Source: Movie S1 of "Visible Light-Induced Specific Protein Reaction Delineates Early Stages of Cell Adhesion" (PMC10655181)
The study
The authors cage the protein SpyCatcher003 with a light-sensitive unnatural amino acid (HCK), so that 405 nm light lets it bond covalently to SpyTag003. They use this to join two halves of talin, a protein linking integrins to actin, in living cells.

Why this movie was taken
It tests the method in live fibroblasts lacking both talin genes. The cells carry Talin head-SpyTag003, caged SpyCatcher003-Talin rod-mScarletI, the machinery for inserting HCK, and LifeAct-mNeonGreen, which labels actin; they were cultured with HCK. After a text card, the top row shows a 405 nm activated cell and the bottom row an unactivated cell. Columns: actin (inverted, dark = more actin), bright-field, and merge (actin green on bright-field). Confocal imaging. The activated cell gets 5 s of 405 nm light in a 4.0 µm region (magenta circle) at 1 min 50 s. The clock is mm:ss and reads 07:55 at the end. The scale bar length is not stated.

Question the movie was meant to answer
Does local 405 nm light change the cell's outline or its actin, how soon and where, compared with the unactivated cell?

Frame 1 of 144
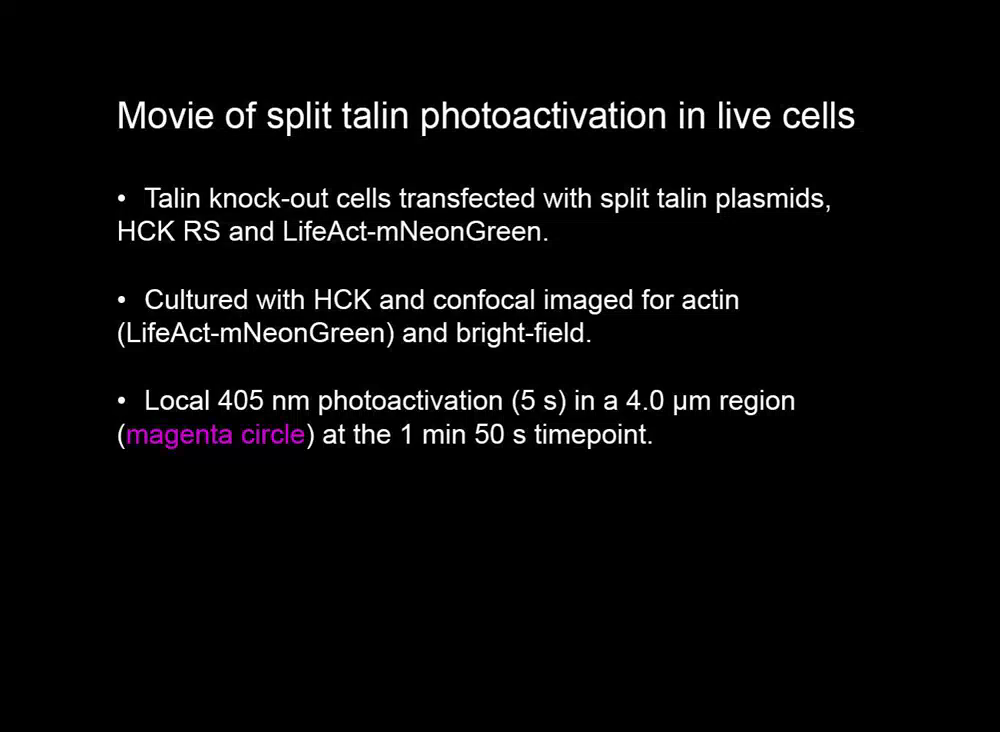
These fibroblasts lack both talin genes, so they are missing the protein that normally couples integrins to actin. In ordinary fibroblasts, talin's head binds the integrin β tail and helps activate it, while the rod binds actin filaments and recruits vinculin as it is stretched. That link lets actin flowing rearward from the cell edge pull on the matrix, so polymerisation can push the membrane outward; talin-null cells generally spread poorly and stay rounded.

Here talin is returned in two pieces, a head carrying SpyTag003 and a rod carrying SpyCatcher003. HCK, placed in SpyCatcher003 by its dedicated tRNA synthetase (HCK RS), blocks the covalent bond until 405 nm light removes the cage. A 5 s pulse in a 4.0 µm spot at 1 min 50 s should therefore rebuild head-to-rod talin locally, and the question is whether that alone starts protrusion or actin reorganisation. Freed SpyCatcher and joined talin can diffuse, so any response may reach beyond the spot.

This opening card shows no cells, so their state cannot yet be judged. Before the pulse I expect little intact talin and weak adhesion, with LifeAct-mNeonGreen reporting filamentous actin but not talin joining itself.

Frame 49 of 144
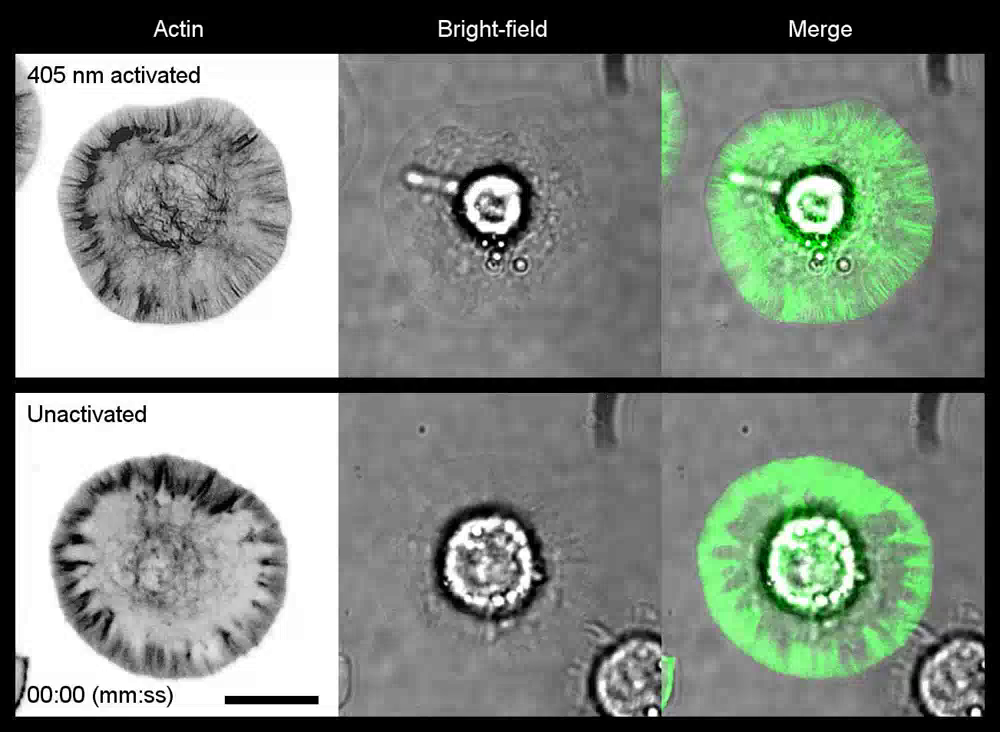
Before any uncaging, both fibroblasts already hold a broad, thin, nearly circular lamella around a thick, refractile cell body. That corrects my expectation of poorly spread, rounded cells. The outline suggests that membrane is being pushed or held out similarly all around, with no clear front or rear. LifeAct-mNeonGreen shows actin in radial ribs near the rim, and neither cell has long stress fibres crossing it.

In other work, talin-null fibroblasts whose weak adhesion is bypassed with Mn2+ spread as just such discs, driven by kindlin-paxillin signalling without talin, whereas talin head alone did not rescue their adhesion to fibronectin [PMC4749545]. The discs here are therefore probably kindlin-driven, and head alone is unlikely to explain the attachment; the separate rod, the substrate or some light-independent joining may help. Too little head-to-rod linkage probably exists to bear traction and polarise the cell.

The cells differ at the start: the one to be activated has fine ribs, a few dense patches and a central actin meshwork, whereas the control has coarser bundles outside an actin-poorer zone. Each cell's own pre-pulse state is therefore the fairer baseline. This is 00:00, so nothing here is a response to light.

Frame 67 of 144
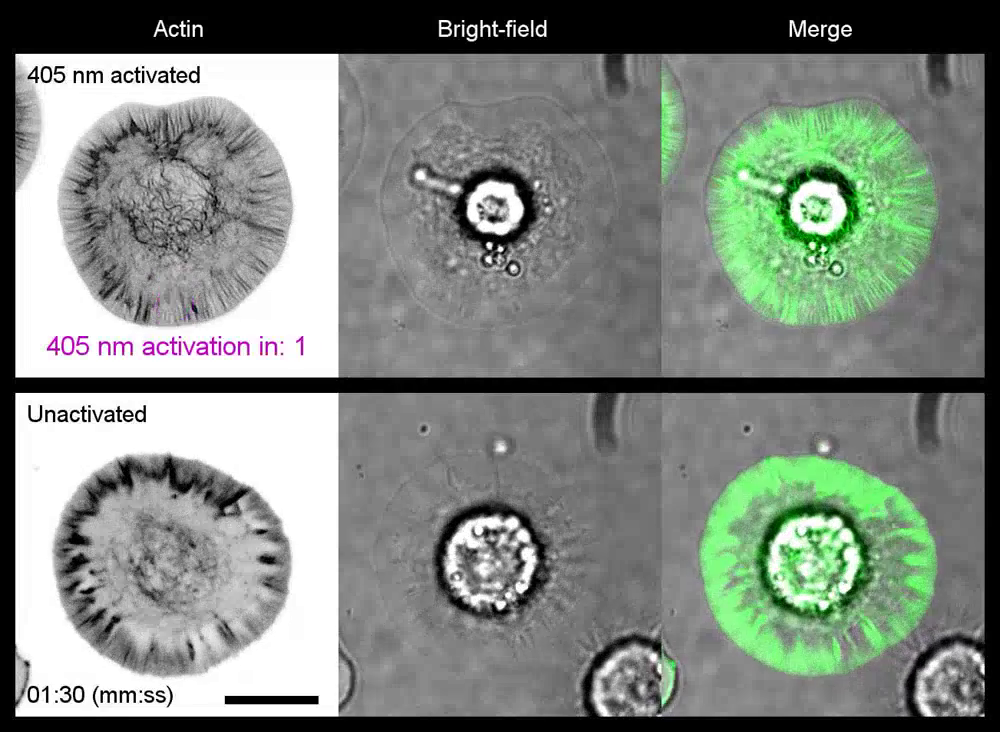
Both fibroblasts keep rebuilding their actin while holding their outlines nearly still, so the disc is a dynamic balance rather than a resting state. In the cell to be activated, the dense LifeAct patches near the upper-left rim break up and shift inward, leaving a more even fringe of fine radial ribs; around the cell body, the meshwork resolves into curved filaments. The control's coarse peripheral bundles also change shape and spacing.

Probably, polymerisation at the rim is offset by rearward flow and disassembly further in. With few talin links to act as a clutch, most new actin would slip backward instead of advancing the membrane, though membrane tension could also limit the edge.

The marked target lies in the fringe at the lower rim, and the countdown precedes the pulse. Actin turnover alone therefore cannot count as a response to light; a sustained local change in outline or rib organisation would be stronger evidence.

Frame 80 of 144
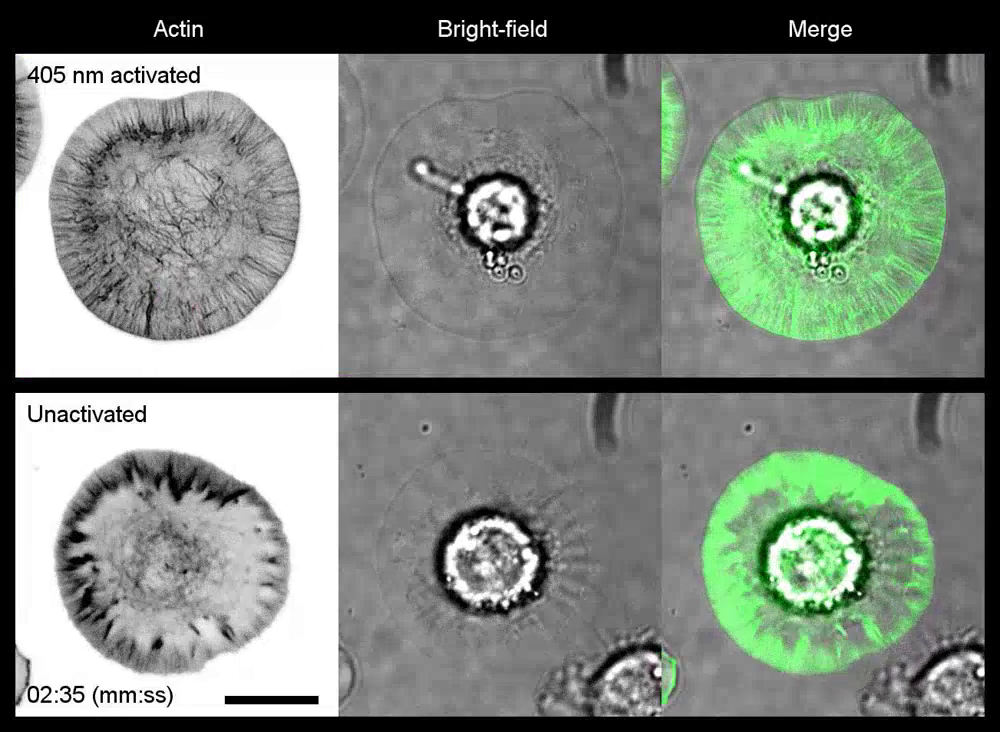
The activated fibroblast has switched from holding its edge to spreading, and the switch begins on the lit side. By 02:00, 10 s after the pulse started, the lower half of the rim, an arc wider than the spot but including it, has moved out by roughly 0.2-0.4 µm (taking the drawn spot as 4 µm across), while the opposite rim has not moved. The far, upper rim joins about 15-20 s later, so by 02:25 the advance runs all around. The lit margin moves at about 3 µm per minute, and by 02:35 the cell covers nearly a fifth more area than at 01:30. The unactivated cell barely changes in area while its coarse actin bundles go on remodelling.

LifeAct signal in the fringe first thickens behind the lower margin, from about 02:25, and not yet on the opposite side. The dense upper-left actin forms a broken arc at the fringe's inner border, though its remodelling began before the pulse.

Probably, rejoined talin resists rearward actin slip, so polymerisation moves the membrane outward. SpyCatcher003 bonds a terminal SpyTag003 within seconds at micromolar concentrations [PMC8878318], and the delay across a cell some 24 µm wide is about what a diffusing protein would need, so freed rod or joined talin could carry the response; spreading signals are another possibility. Timing and direction support a response starting at the spot, but this control received no 405 nm light, so a direct effect of illumination remains possible.

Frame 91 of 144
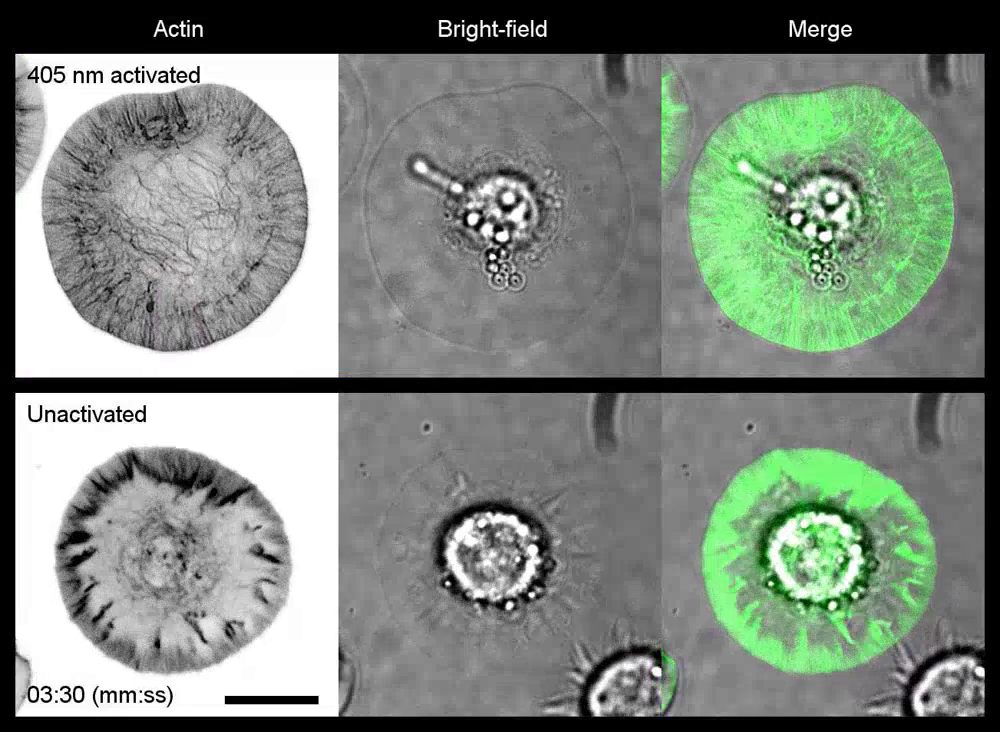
The activated fibroblast keeps spreading, but more slowly: it gains roughly 13% in area over these 55 s, and the rate falls to less than half of its peak near 02:15. The advance still runs around the whole rim, and the thicker LifeAct fringe, first seen behind the lit margin, has by about 03:05 also formed on the opposite, upper-left side. The control's outline barely changes as its coarse bundles remodel.

Behind the new margin, LifeAct shows ribs giving way to knots and curls at the fringe's inner border: the dense upper arc becomes a tangled loop, and a thick lower bundle shortens into a compact knot. Both stay roughly in place while the rim moves away from them. This fits actin that is partly held to the matrix by rejoined talin, with old bundles probably buckling or being pulled together by myosin. The central meshwork thins into long, curved filaments, perhaps as its actin is recycled outward.

The cell body loses much of its thick refractile ring, most steeply from 02:35 to 03:15 and thus after the rim began to advance, probably flattening as it supplies the growing lamella, though focus drift could contribute. Mature adhesions cannot be inferred, since no straight stress fibres have formed.

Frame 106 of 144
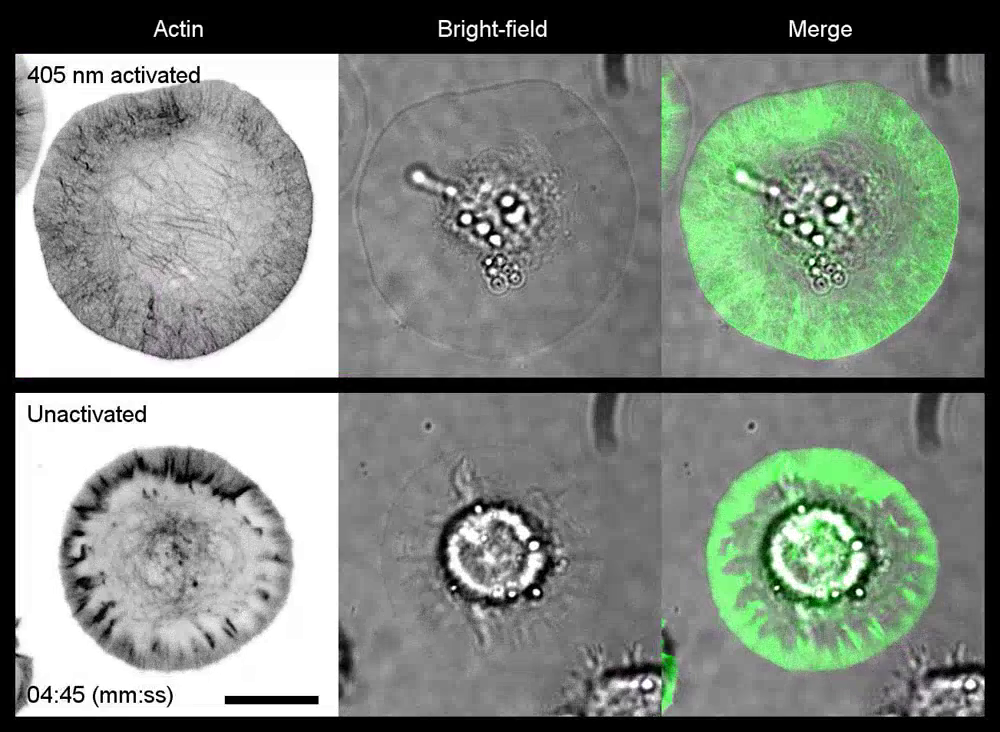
The activated fibroblast is still spreading, but the advance is slowing: it gains roughly 8% in area over 75 s, against about 13% in the preceding 55 s. Membrane tension, a shrinking membrane reserve or a finite pool of freed talin rod could each slow it.

Its lamella is also changing architecture. The fine radial ribs gradually give way to a more uniform, randomly oriented LifeAct mesh, while the upper tangle blurs into a diffuse patch and the lower knot breaks into a fading chain near its original position. Probably, the old bundles disassemble while branched, perhaps Arp2/3-built, actin fills the widened lamella. Over the cell centre, filaments become straighter and more parallel, hinting at tension, but they are not clearly stress fibres.

The cell body's refractile ring is now nearly gone while its granules remain sharp, which favours real flattening over focus drift. The control keeps its ring and outline, although its coarse upper bundles split into more, narrower spikes, so actin turnover continues without net spreading.

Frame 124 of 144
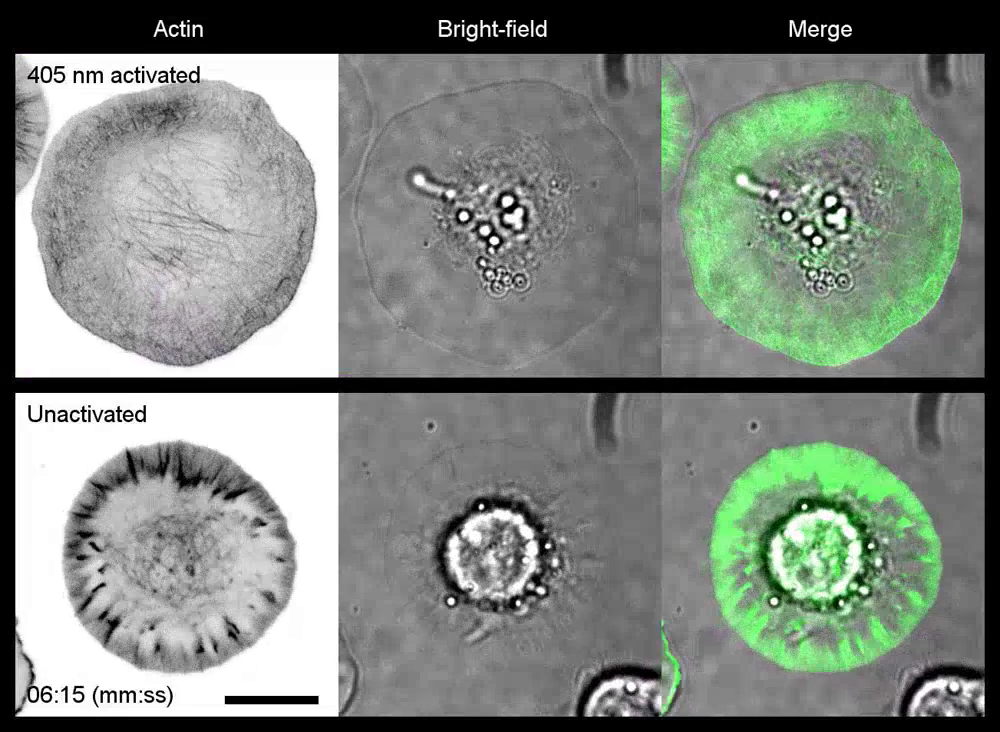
The activated fibroblast is nearing a spreading plateau: it gains only about 3-4% in area over 90 s, no longer clearly more than the control's small drift. Its edge is also less uniform. The lower and right margins still creep outward while the upper-left barely moves, and shallow dents now separate gently bulging sectors. Membrane tension probably now nearly balances polymerisation, leaving local differences in adhesion or actin growth to decide which sectors advance.

In the lamella, the last coarse ribs and the lower chain dissolve into a fine LifeAct mesh, while a new dense ridge forms just inside the lower-right margin and runs parallel to it, perhaps a ruffle or an actin arc being drawn inward. Over the centre, many short filaments give way to fewer, longer bundles, some fanning out from a common region. Myosin could be gathering them, perhaps against new anchorage, but adhesions are not labelled.

The control's refractile cell body persists. A hooked actin clump on its left side thickens by 05:00, then fades within about 30 s as other spikes re-form, consistent with assembly and disassembly without firm anchorage.

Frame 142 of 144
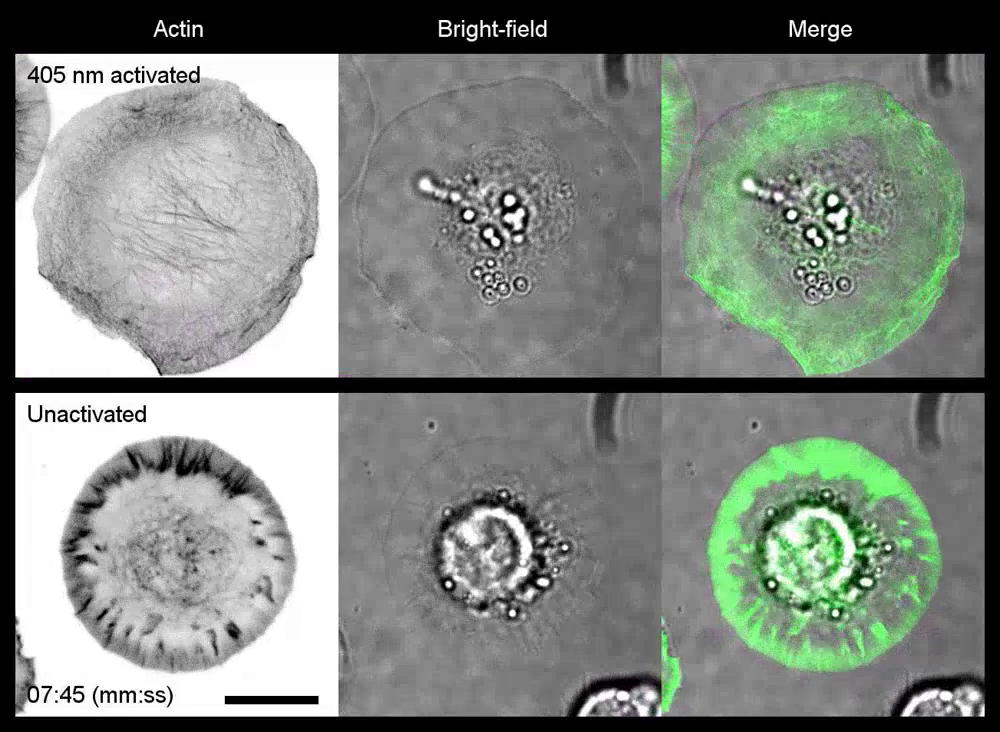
The activated fibroblast has stopped spreading evenly and begun to break symmetry. A dense LifeAct band appears along its lower-left margin at 06:55-07:00. That sector then pulls inward by nearly 1 µm in about 20 s, between two actin-rich corners, while the neighbouring lowest margin still advances. By 07:30-07:45 the band has faded and left a faint, grainy actin fringe as the outermost edge. That edge does not move back out, and the flanks near the corners still retreat slowly, so renewed protrusion is not established. Smaller dense edges appear at the right and upper right from about 07:10, and total area changes little, so the plateau is active rather than static.

In other spreading fibroblasts, uniform protrusion gives way to a late phase mixing protrusion, quiescence, myosin II-dependent edge contractions and larger retractions, with rising membrane tension one suggested trigger [PMC2581916]. That probably explains this, with the corners perhaps held by talin-linked adhesions, though local adhesion failure or a ruffle folding back would look similar. Central bundles persist, without mature stress fibres.

The control remodels its coarse bundles but keeps its round outline and refractile body, whose dark halo thins slowly. The contraction comes five minutes after the pulse, so it is probably a later consequence of spreading.

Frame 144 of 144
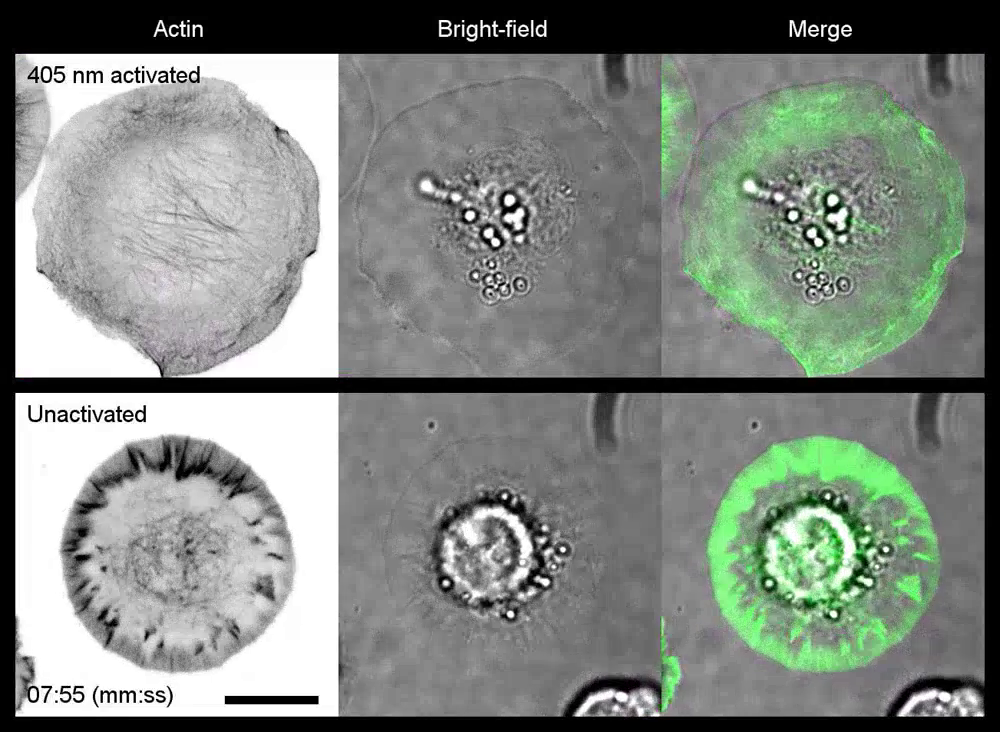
The activated fibroblast stays on its active plateau: over these 10 s its area is essentially unchanged. At the lower-left margin the faint, grainy actin fringe persists outside the former band and holds its position, so the retracted sector has stalled and shows no clear renewed protrusion, while the actin-rich corners stay in place. Small dense edges at the right and upper right persist, so contractile and quiet sectors probably coexist around the rim.

The control's actin turns over faster than its edge moves. A dense clump at its lower right breaks up by 07:50, while a wedge on its right side fills out, yet its outline and refractile body hold. Active assembly alone therefore does not spread this cell.

Overall, spreading began on the lit side by 10 s after the pulse started and had reached the far rim within about 35 s, then slowed, with later remodelling and edge contraction. Rejoined talin engaging actin with integrins is the likely cause, but one cell per condition and a control without 405 nm light cannot exclude a direct light effect.

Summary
Talin clutches flowing actin to integrins so that polymerisation can advance the cell edge. In these talin-null fibroblasts, a separate head and caged rod leave that clutch incomplete until 405 nm light frees SpyCatcher003. Both cells start as round, spread discs, and until 01:45 LifeAct-labelled ribs turn over while the outlines hold, probably because much new actin slips rearward.

After the 01:50 pulse, the lower half of the activated cell's rim, where the light fell, is already moving by 02:00. The opposite rim joins 15-20 s later, and by 02:35 the cell is nearly a fifth larger. It then spreads around its whole rim, slows towards a plateau near 06:15, and finishes about 50% larger than at 01:30. Its fine ribs give way to a lamellar mesh, longer bundles form over the centre, and the cell body flattens. From about 06:55, one margin contracts between two corners and then stalls, without clear renewed protrusion.

The unactivated cell continuously rebuilds its coarse bundles, yet keeps a refractile cell body, with only slow thinning of its halo, and stays within a few percent of its starting area.

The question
Yes, outline and actin both change after the pulse, and the control does not spread. Frames 73 to 80 show the onset: the lit side moves 10 s after the pulse starts, and the far side about 25-35 s after. The actin fringe thickens in the same order, at the lit side from about 02:25 and opposite it by about 03:05. Frames 91 to 124 show slowing and ribs becoming mesh; frames 132 to 144 show late edge contraction. The response therefore starts at and around the spot but does not stay there.

The movie answers timing and location clearly for this cell, but cause only partly. Actin was already remodelling before the pulse, the cells differed initially, there is one cell per condition, and the control received no 405 nm light. Talin joining itself is not shown.

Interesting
First, a 4.0 µm pulse triggers spreading that begins on the lit side, reaches the far rim within half a minute, and leaves the lower margin the furthest advanced. Diffusing freed rod or joined talin could carry it at this speed, as could a spreading signal. The order of onset is clear in this cell; its mechanism is a guess, and the early arc was much wider than the spot. Moving the spot while imaging the rod's mScarletI and an adhesion marker would test this.

Second, the refractile cell body flattens mostly after the rim has begun to advance. It may supply membrane and volume, with exhaustion of that reserve or rising tension ending spreading. Flattening is fairly certain; its role is a guess. Volume imaging and a membrane-tension probe could test it.

Third, ribs coil into knots and dissolve into mesh before the edge contracts. This could mark a shift from bundled to branched actin, then to myosin-driven pulling. The sequence is clear, the mechanism uncertain. Arp2/3 or myosin II inhibition, plus 405 nm controls carrying a SpyTag unable to react, would separate these steps from direct light effects.

